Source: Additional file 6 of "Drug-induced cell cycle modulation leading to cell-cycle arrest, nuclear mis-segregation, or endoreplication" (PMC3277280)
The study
The authors made Fucci2, a two-colour fluorescent cell-cycle indicator, expressed it stably in cultured cell lines, and used population measurements and time-lapse imaging to examine how anticancer drugs affect the cell cycle of individual cells.

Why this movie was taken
It is one of several etoposide movies at different doses. NMuMG (normal murine mammary gland) cells expressing Fucci2 are kept in 10 µM etoposide, an inhibitor of DNA topoisomerase II. Grey is transmitted light (DIC). mVenus-hGem (yellowish green) marks nuclei in S/G2/M; mCherry-hCdt1 (red, looking pink-magenta here) marks nuclei in G1; both together mark the G1/S transition. Dying cells can lose both signals. The frame appears to be six fields, two columns by three rows; the caption does not describe the layout. White arrows are added by the authors. Images every 22.5 min for about 50 h; the clock appears to read days:hours:minutes at the end. No scale bar.

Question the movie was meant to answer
How do nuclear colour, nuclear appearance and cell division change over time in individual cells kept in this dose of etoposide?

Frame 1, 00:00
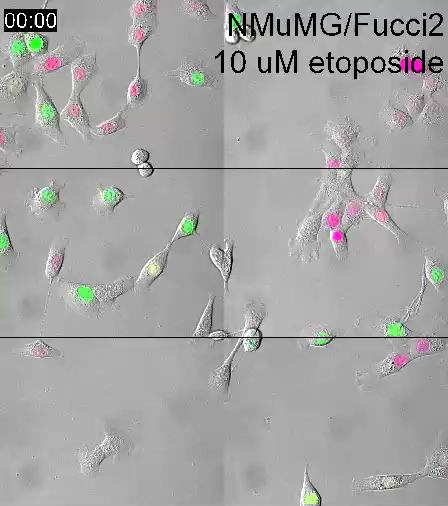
These are mammary epithelial cells, sparsely plated and dividing out of step, each reporting its cell-cycle phase through two ubiquitin ligases. From other work, SCF-Skp2 destroys the hCdt1 probe during S and G2, while APC/C-Cdh1 destroys the hGem probe from late mitosis through G1. mCherry-hCdt1 therefore builds up in G1 nuclei, mVenus-hGem fills S/G2 nuclei, and both overlap briefly as S phase begins.

The population still looks like a normal cycling one: many spread cells carry hCdt1 alone, many others hGem alone, and a few show both, as expected at G1/S. Several cells have almost no signal, which fits early G1 before hCdt1 has accumulated, though weak expression is possible. A rounded cell with dim hGem spread through its body is probably in mitosis, its envelope open and the probe diluted into the cytoplasm. Unlabelled rounded pairs may be newly divided daughters, although rounding alone cannot exclude dying cells.

Etoposide traps topoisomerase II on cut DNA, leaving double-strand breaks, most damagingly where replication or transcription meets them. The experiment asks whether cells starting in different phases then arrest, divide, skip mitosis or die. One frame cannot show a drug response, so this serves as the baseline.

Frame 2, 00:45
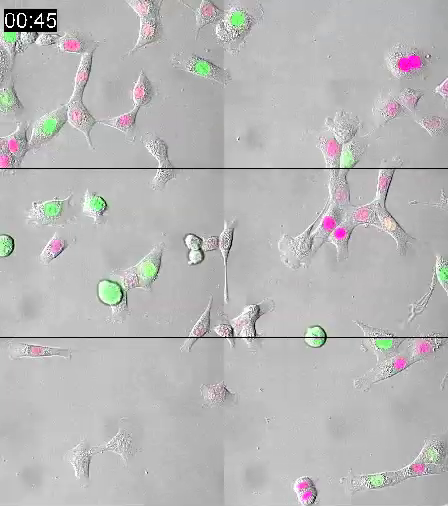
The cycle keeps running 45 minutes in, so this dose has not yet closed either the entry to S phase or the entry to mitosis in every cell. In the central cluster, one G1 cell now adds hGem to its fading hCdt1, and a neighbour with little signal before now has a clear hGem nucleus. APC/C-Cdh1 has presumably switched off in both as S phase begins, where replication forks can run into trapped topoisomerase.

Elsewhere, hGem-positive cells that were spread have rounded up, and in at least one the probe fills most of the cell body, as expected once the nuclear envelope opens. These were probably late G2 cells already past the damage checkpoint. The unlabelled rounded pair has flattened and spread, supporting newborn daughters rather than dying cells.

A new rounded pair carries strong hCdt1 near where a mixed-signal cell sat. They may be its daughters after hGem destruction, but the gap between frames leaves this lineage uncertain.

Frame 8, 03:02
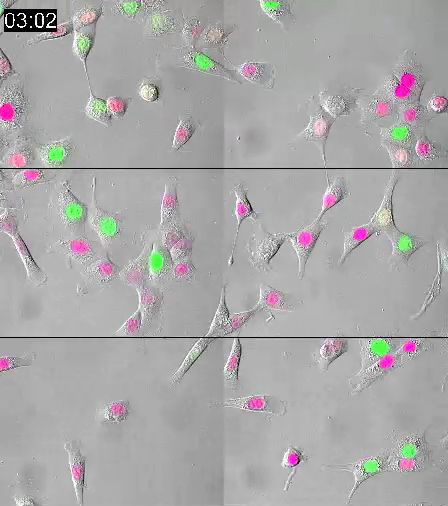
The cells already in mitosis finish it, while no new ones enter. The three rounded hGem-filled cells each become an unlabelled pair within one frame, as expected when APC/C destroys hGem around anaphase. Topoisomerase II poisoning has therefore not blocked their separation, although their DNA may be damaged. Most traceable daughters flatten and slowly acquire nuclear hCdt1 over the next one to two hours, as do unlabelled pairs born earlier.

That delay weakens my earlier guess that the rounded pair with strong hCdt1 was newborn; its members were probably already well into G1.

S-phase entry continues: two linked G1 cells pass through double signal to hGem, and in the central cluster one cell completes the switch while its neighbour begins it. A rounded cell also gains hGem while keeping hCdt1, so it is at G1/S rather than in mitosis.

Spread hGem cells stay spread with intact nuclei. This may be the start of a G2 checkpoint arrest, but three hours is too short to distinguish that from normal S/G2.

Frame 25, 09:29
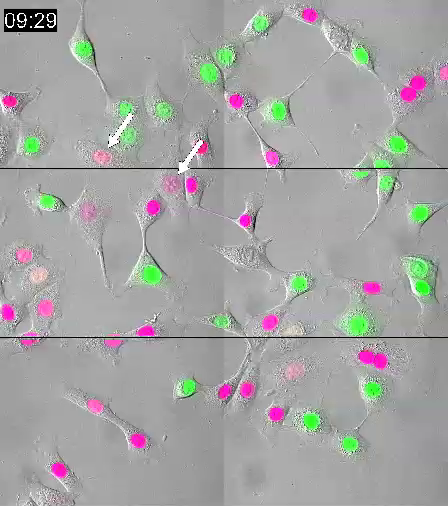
Some damaged cells now leave G2 without dividing. Three spread hGem cells, two side by side and one nearby, lose hGem and turn on hCdt1 within roughly one to two hours. Each keeps a single broad nucleus in a flat body, with no rounding or daughter pair seen, unlike the earlier divisions. The authors' arrows follow these switches. Probably persistent breaks, acting through checkpoint kinases and p21, suppress Cdk activity and activate APC/C-Cdh1 in G2, destroying hGem while hCdt1 is spared. The result would be a G1-like cell with replicated DNA; whether it re-replicates or stays arrested is still open.

S-phase entry continues: the rounded double-positive cell spreads and becomes hGem-positive, as do several former G1 cells. Most hGem cells stay flat, which increasingly suggests G2 delay.

The mitotic block is incomplete, however. One hGem cell rounds up near 07:13, the probe filling its body, becomes lobed, then seems to flatten with little label, so its division may be abnormal.

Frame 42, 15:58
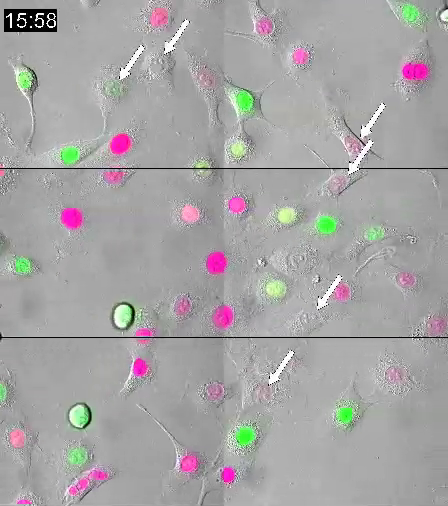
Leaving G2 without dividing is now a common fate. In newly followed cells, nuclear hGem fades over one to two hours while the body stays flat; hCdt1 then appears weakly in a single nucleus. In between, the nucleus is almost unlabelled, as in some arrowed cells now. That gap fits APC/C-Cdh1 destroying hGem quickly while hCdt1, no longer degraded, must be made anew. The spread of onset times probably reflects where each cell was in S or G2 when its DNA broke.

The cell that rounded near 07:13 shows what an attempted mitosis costs. After it flattened, it slowly gained hCdt1 in a broad nucleus with small pieces beside it, and near the bottom edge it now holds a chain of separate hCdt1 nuclei, so its chromosomes were probably mis-segregated.

Some cells still enter mitosis: at least two spread hGem cells have rounded up, the probe filling the body. Another, rounded from 13:18 to 14:26, flattened and lost hGem without a clear daughter pair so far.

G1 cells still start S phase: two in the central-right group gain hGem while hCdt1 fades.

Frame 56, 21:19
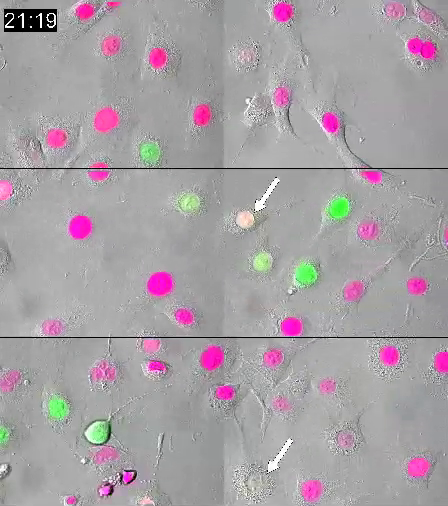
Most cells have now moved into a G1-like state without dividing. The earlier arrowed cells carry hCdt1 in single nuclei, and several more have followed. In one spread cell, strong hGem at 19:24 is gone by 20:33 and weak hCdt1 appears by 21:19; the lower arrowed cell has just lost its hGem.

A minority still enters mitosis, and it goes badly. Both cells rounded at 15:58 lose hGem, flatten without a clear daughter pair and slowly gain hCdt1 in lobed nuclei. A cell at the left edge, probably one still in G1/S near 14:49, rounds at 17:52 and later flattens with a pale, segmented nucleus. A fourth rounds by 19:24, loses hGem and pinches into two unequal lobes at 20:56. Where the cell rounded near 13:41 flattened, two pale hCdt1 nuclei emerge, so that one did separate chromosomes, perhaps unevenly. APC/C was activated each time; broken or tangled DNA probably spoiled segregation. Another hGem cell has just rounded up.

The cell with several hCdt1 pieces blebs and breaks into dense bodies that keep the probe, consistent with apoptosis after its abnormal mitosis.

S-phase entry persists: one central G1 cell becomes mostly hGem-positive, and the upper arrowed neighbour now carries both probes.

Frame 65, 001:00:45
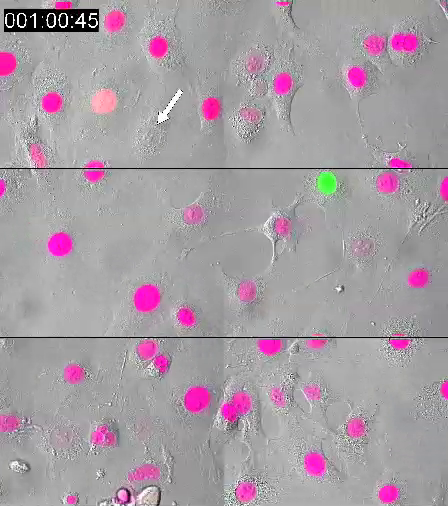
The last large group of hGem cells now switches to the G1-like state without dividing. In three, hGem fades within about an hour, in at least two after spreading dimly through a still-flat body; two then show faint hCdt1, while the arrowed one remains unlabelled. Only one strong hGem nucleus remains in view.

Three paler nuclei return to hCdt1 through double label, including both central neighbours. Each had been gaining hGem for hours; the upper one peaks near 22:04 without ever clearing hCdt1, then loses hGem. They probably began S phase and abandoned it when APC/C-Cdh1 switched on. Double label alone therefore does not give direction.

The rounded hGem cell loses the probe as it becomes dumbbell-shaped by 22:27. Its upper half flattens and shows a faint hCdt1 nucleus by 23:59; the other half is lost over a neighbour. The cell that pinched at 20:56 now shows two pale hCdt1 nuclei of unequal size. One more cell rounds at the bottom edge by 23:59, hGem filling its body and then fading.

One large hCdt1 nucleus, in a cell arrowed at 09:29 after leaving G2 undivided, slowly gains hGem, suggesting it is starting to re-replicate.

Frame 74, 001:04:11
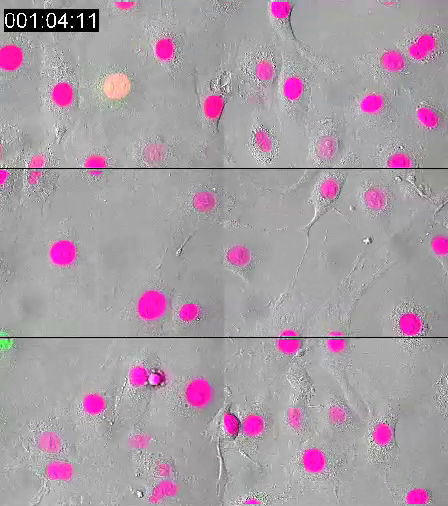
The last strongly hGem-positive cell followed in the interior has now left G2 without dividing, so nearly every cell in view is in a G1-like state. Its hGem dims by 02:40 and is gone by 03:02, when faint hCdt1 appears in a single nucleus of a flat cell; hCdt1 then strengthens. It can be followed because it crosses the border between two image fields, which are therefore adjoining areas. Several earlier switchers, including the previously arrowed unlabelled cell, also gain hCdt1, consistent with sustained APC/C-Cdh1 activity and slow build-up of new probe.

No new cell rounds up. The one rounded at the bottom edge flattens by 01:31, and a pale hCdt1 nucleus appears there, beside the lobed nucleus of an earlier mitosis. One hGem nucleus enters at the left edge, too partial to interpret. The large double-positive nucleus still carries both probes hours later, too long for a brief normal G1/S passage; it may be stalled.

One compact cell in a close pair, hCdt1-positive since before 16:00, shrinks and blebs by 03:48, probably entering apoptosis without having left G1. Most others survive and still crawl, as if arrested rather than dying.

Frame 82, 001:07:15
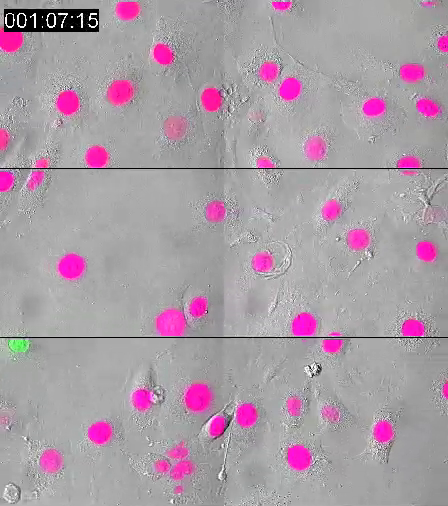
The large double-positive nucleus now resolves back to the G1-like state without mitosis. It keeps both probes until about 05:43, then hGem fades over roughly an hour and a half, leaving a single hCdt1 nucleus in a flat cell. Because this cell had already skipped mitosis and hCdt1 never cleared, it was probably an abortive attempt to re-replicate, ended when APC/C-Cdh1 became active again.

The blebbing hCdt1 cell dies. It rounds into a smooth ball by 05:20, then loses its probe within one frame, leaving granular remains beside its intact partner. Such abrupt loss suggests membrane rupture, probably secondary necrosis after apoptosis. In the lower right group, an unlabelled granular body beside the two pale nuclei draws out and condenses into a dense clump by 05:20; it may be a cell or an anucleate piece left by their abnormal mitosis.

A ring-edged, unlabelled body with no visible nucleus enters from below at 05:20 and glides through two fields, probably a motile cell fragment. The very large hCdt1 nucleus turns paler late on, perhaps gaining hGem. The left-edge cell retains strong hGem. The lobed and pale nuclei left by late mitoses cluster but persist.

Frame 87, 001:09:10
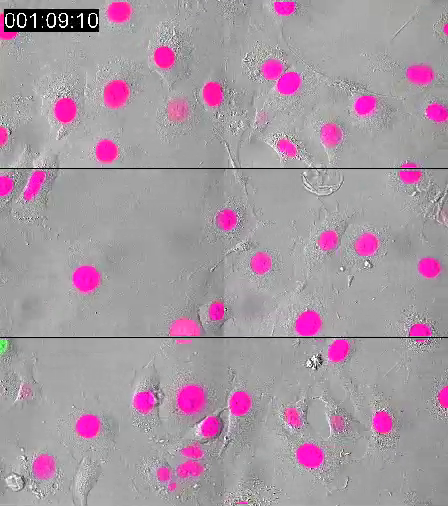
The G1-like arrest holds: no cell rounds up with hGem or divides, and almost every nucleus keeps hCdt1, so APC/C-Cdh1 probably remains active while Cdk activity stays low.

The exception is the very large hCdt1 nucleus I suspected earlier. Its colour shifts steadily toward double label across successive frames, supporting a slow gain of hGem while hCdt1 remains. It too can be followed back to a cell arrowed at 09:29 that left G2 undivided, so it may be trying to replicate already duplicated DNA, but the probes do not measure DNA content, and the earlier double-positive nucleus reverted.

Arrest does not stop the cytoskeleton. Two weakly labelled neighbours, probably sisters from the mitosis seen near 13:41, pull their margins apart, largely close the gap within a frame or so, then open another. The ring-edged fragment keeps gliding, still unlabelled. A compact cell rounds briefly and partly respreads with its hCdt1 nucleus intact, so this is a shape change, not mitosis. The lobed hCdt1 nuclei also persist without apoptosis.

The remaining strongly hGem-positive cell lies partly out of view at the left edge, its fate unresolved.

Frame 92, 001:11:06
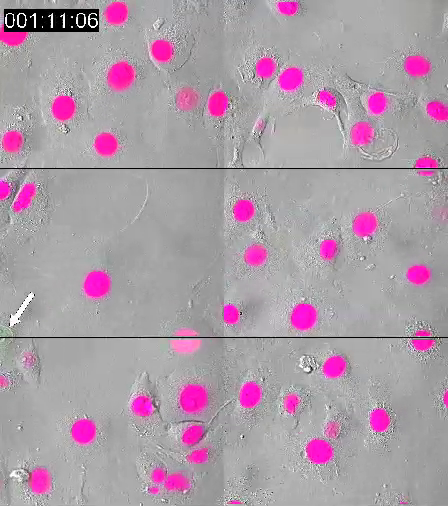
The last strongly hGem-positive cell in view, at the left edge, now appears to leave S/G2 without dividing. Its hGem dims over the interval, and by 11:06, when the authors arrow it, only a faint haze remains, apparently spread beyond the nucleus in a still-flat body. Earlier switchers looked similar, so APC/C-Cdh1 has probably been activated here too, more than a day later than in the first cells. hCdt1 is not yet visible, and the cell is only partly in frame.

The very large double-labelled nucleus stays pale without clearing hCdt1, so any S-phase entry remains incomplete.

Arrested cells remain contractile. The two unequal daughters of the mitosis that began at 19:24 have drifted apart: the larger, a compact hCdt1-positive cell, pulls back over two hours, leaving a smooth, concave margin that suggests tension between adhesions, and the smaller, with a tiny weakly labelled nucleus, becomes a spindle. The ring-edged body passes under or over a neighbour's nucleus while keeping its own outline, so it is probably a free fragment rather than that cell's lamellipodium. No cell divides or clearly dies.

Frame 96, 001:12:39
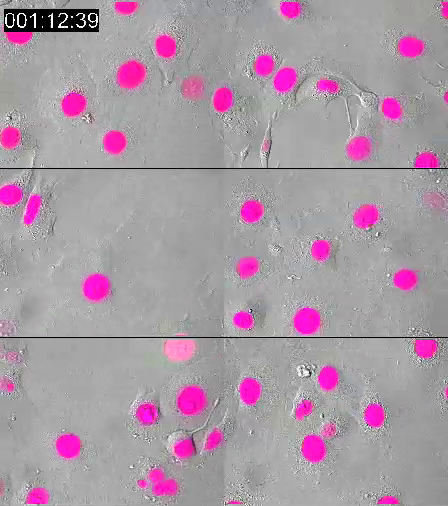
The left-edge cell completes its exit from S/G2 without dividing. Its last hGem haze is gone within a frame or so, the nucleus is almost unlabelled for a short time, and faint nuclear hCdt1 appears by about 12:15 in a still-flat body. This is the order seen in earlier switchers, supporting APC/C-Cdh1 activation followed by new hCdt1 build-up. No strongly hGem-only cell now remains in view.

The very large nucleus still carries both probes and has not cleared hCdt1, so its attempted S phase, if that is what it is, remains stalled. Fragmented hCdt1 nuclei persist, and no cell divides or clearly dies.

The arrested cells keep remodelling their cytoskeleton: the compact cell that had pulled back spreads again into an arch, while its smaller sister stays drawn out into a spindle. The ring-edged body reaches the right border by 12:15 and is gone a frame later. In nearly seven hours of gliding across fields it never showed either probe or a nucleus, so it is best read as a motile anucleate fragment, its actin machinery working without a nucleus.

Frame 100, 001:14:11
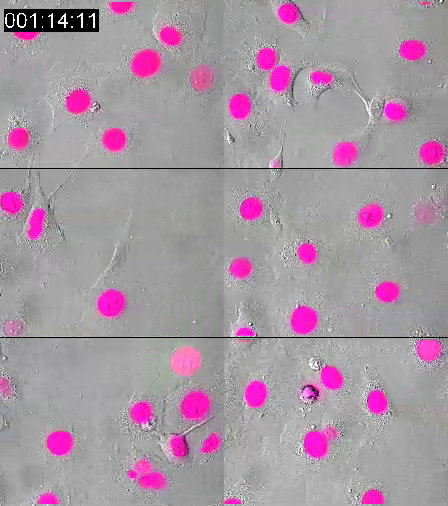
Delayed cell death claims another cell while the rest of the population stays arrested. In the lower right group, near the granular remains of an earlier death, a small hCdt1-positive cell contracts and its nucleus becomes irregular by 13:25. It looks blebbed by 13:48, and by 14:11 it is a dense, dark-rimmed ball still holding patches of probe. This collapse within about an hour fits apoptosis. The lack of hGem argues against mitotic rounding, and the retained probe suggests the membrane has not yet ruptured. Followed back, this nucleus is one of the two pale ones left by the mitosis seen near 13:41 on the first day, so unrepaired breaks and mis-segregated chromosomes may both drive its death; its probable sister is still flat.

The very large nucleus keeps both probes, the fragmented hCdt1 nuclei persist, and no cell divides.

Arrested cells still adhere and move. The arched cell's thin process detaches from the cell below and recoils over successive frames, showing it was under tension. The weakly labelled spindle cell reaches the border of the field below and pushes its front across it, so these fields also adjoin.

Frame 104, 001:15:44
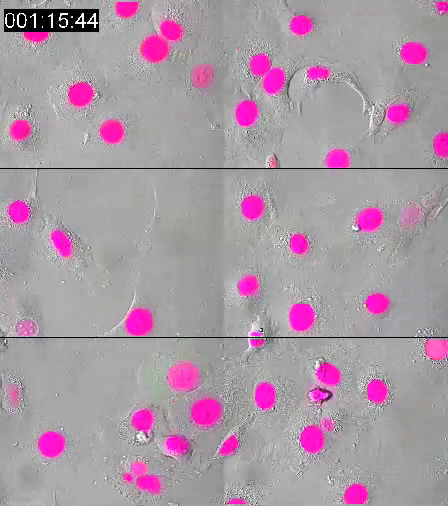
The arrest holds: every clear nucleus carries hCdt1, none carries strong hGem alone, and no cell divides.

The very large double-labelled nucleus still has both probes, and a faint hGem haze extends into its flat cell body. Its hGem is strongest near 13:25 and falls steadily afterwards, so by 15:44 the nucleus has clearly shifted back toward hCdt1. Earlier switchers spread hGem this way before losing it, so APC/C-Cdh1 is probably ending this abortive S-phase attempt.

The dying cell collapses from a dense ball into a smaller, angular remnant that keeps hCdt1, unlike the earlier corpse that lost its probe abruptly. Its contents are probably still enclosed, as expected of apoptosis before membrane rupture.

Surviving cells still migrate actively. One stretched cell, whose elongated nucleus dates from the left-edge mitosis of the first evening, releases its rear processes and advances with a broad front, and a compact cell in the lower cluster loses its taut process within one frame and becomes smoother in outline. Cell-cycle arrest has therefore left adhesion turnover and contractility working.

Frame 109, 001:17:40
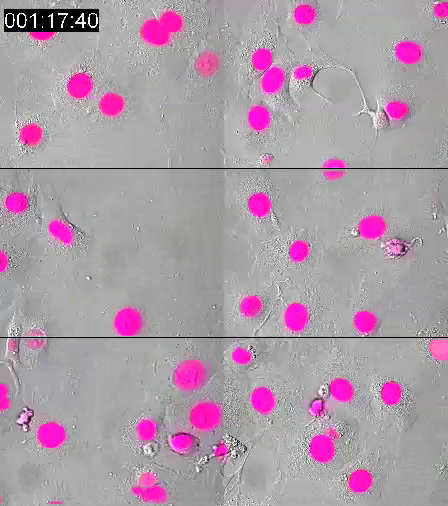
Delayed apoptosis now takes several cells within two hours. A weakly hCdt1-labelled cell at the edge of the lower left field shows a condensed nucleus at 16:07, blebs by 16:31 and then breaks into small bodies. A pale-nucleus cell near the right border, still flat at 16:07, is probably the dense, blebbing body trailing a process one frame later. A narrow hCdt1-positive cell at the border of the lower fields retracts by 17:17 and is blebbing by 17:40. None showed clear hGem, so each dies from the G1-like state. The narrow cell, however, can be followed back to the faint nucleus that appeared where the dumbbell-shaped mitosis of 22:27 flattened, so a faulty division probably preceded its death by most of a day. Persistent breaks may drive these deaths, perhaps through p53, but the trigger is not visible.

The very large nucleus loses its hGem haze and keeps its shift toward hCdt1, supporting APC/C-Cdh1 ending its abortive S phase.

Contraction alone does not predict death: the compact cell straddling a field border leaves its process behind, moves down and respreads, and the arched cell draws in its body while a thin tether holds. No cell divides.

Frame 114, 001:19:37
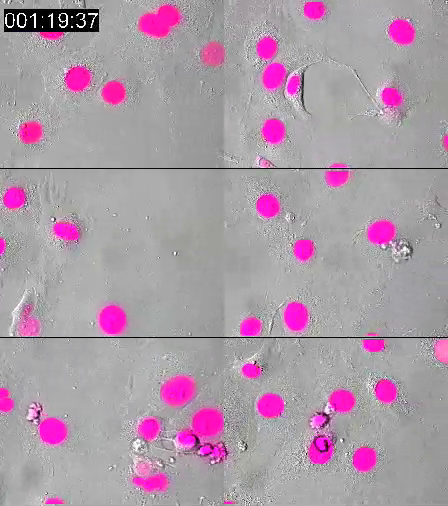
Apoptosis now runs to different endpoints while the surviving cells stay arrested. In the lower right group, a weakly hCdt1-labelled cell beside a larger nucleus is still irregular and flat at 18:27. It becomes a smooth, dark-rimmed ball one frame later, then shrinks, and by 19:37 lies over its neighbour's nucleus. That neighbour may be engulfing it, as epithelial cells can do with apoptotic neighbours, but simple overlap would look the same. It is the second of the two pale nuclei from the mitosis near 13:41; with the cell lost at 14:11, both products of that division are now dead.

The blebbing cell near the right border draws in its process by about 18:27 and holds its hCdt1 until 19:13, then loses it within one frame, leaving granular remains. Its membrane has probably ruptured, as in secondary necrosis. The dying cell at the border of the lower fields is displaced toward the compact cell within one frame, perhaps pulled by a remaining attachment, and stays labelled as a dense body with blebs.

Surviving cells still move: the weakly labelled spindle cell draws back from the border and broadens, and the arched cell stretches around its concave margin while its tether holds. No hGem-only nucleus appears and no cell divides.

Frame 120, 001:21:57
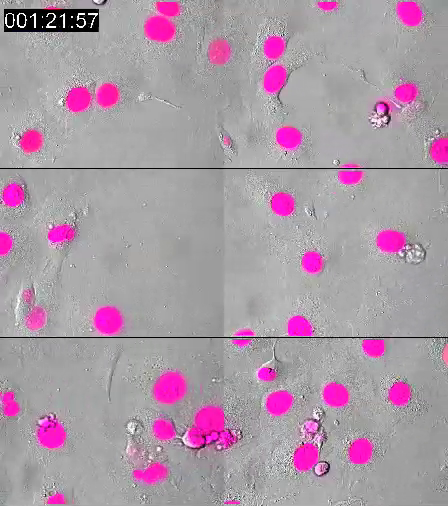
Apoptosis now appears to take the arched cell, while the rest of the population stays arrested. At 21:33 it is still a narrow, hCdt1-positive cell tethered across the gap. One frame later it is gone from there, and a dense, blebbing body that keeps hCdt1 lies near the tether's far anchor. The cell probably contracted, lost its adhesions and was pulled over by the taut tether, although a drifting corpse could look similar. Without hGem, mitotic rounding is unlikely. This was the larger daughter of the unequal division that began at 19:24 on the first day; its small, weakly labelled sister still crawls, so inheriting a tiny nucleus has not been the quicker route to death here.

The smooth dying ball slides off its neighbour's nucleus by about 21:10 and lies free beside the cell by 21:33, so my engulfment suggestion was probably wrong and this was overlap. In the lower left field, apoptotic fragments come to lie over an intact nucleus; uptake and overlap again look alike.

A compact hCdt1-positive cell draws its broad rear into a thin tether across the field border without blebbing, so contraction alone still does not mean death. No hGem-only nucleus appears and no cell divides.

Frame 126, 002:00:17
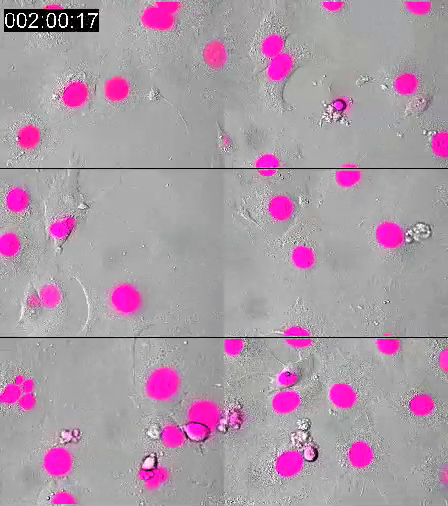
Delayed apoptosis takes one more arrested cell by the two-day mark. In the lower left field, a weakly hCdt1-labelled cell beside the lobed nucleus is still fairly flat at 22:43, blebs violently by 23:07, and by 23:53 is a dense, dark-rimmed body lying over that nucleus. It showed no hGem, so it dies from the G1-like state. Its nucleus probably traces back to the cell that rounded at the bottom edge about a day earlier, so death again follows a late, faulty mitosis, whereas the neighbouring lobed nucleus, also a product of one, survives.

The apoptotic fragments elsewhere in this field separate from the intact nucleus as its cell moves away, so they had been overlapping rather than engulfed. The arched cell's corpse drifts from its neighbour and breaks up further, keeping hCdt1 in one dense core.

Survivors remain motile. The compact cell loses its tether and respreads, the spindle cell releases its rear and broadens at the front, and a curved margin, probably the pale cell's lamella, advances. A cell with at least four hCdt1 nuclear lobes moves further into view, still flat, so gross nuclear fragmentation remains survivable for now. No hGem-only nucleus appears and no cell divides.

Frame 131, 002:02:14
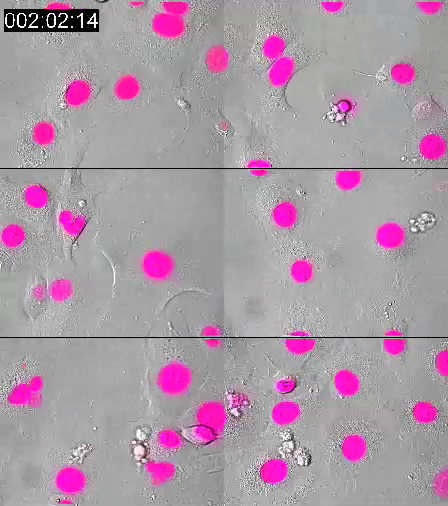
The corpses now finish breaking down while the survivors stay arrested. In the lower right group, the smooth, dark-rimmed ball keeps its probe until 01:27, then becomes granular and unlabelled one frame later, so its membrane has probably ruptured in secondary necrosis. The fragments in the lower left field lose their label by about 01:04, whereas the arched cell's corpse still keeps hCdt1 in its core. The body over the lobed nucleus slides off it, so that was overlap rather than engulfment.

Arrested cells still polarize and migrate. One hCdt1-positive cell crosses from the lower right field through the lower left into the field above, while a curved edge, probably its lamella, advances ahead. The compact, dark-rimmed cell at the border respreads into a spindle, again showing that contraction need not mean death.

The elongated nucleus left by the left-edge mitosis of the first evening folds into a heart shape and the many-lobed nucleus bunches its lobes. Movement probably deforms them, but the lobes themselves date from failed segregation in the first of these cells, which has outlived it by more than a day. No hGem-only nucleus appears, and no cell divides or newly begins to die.

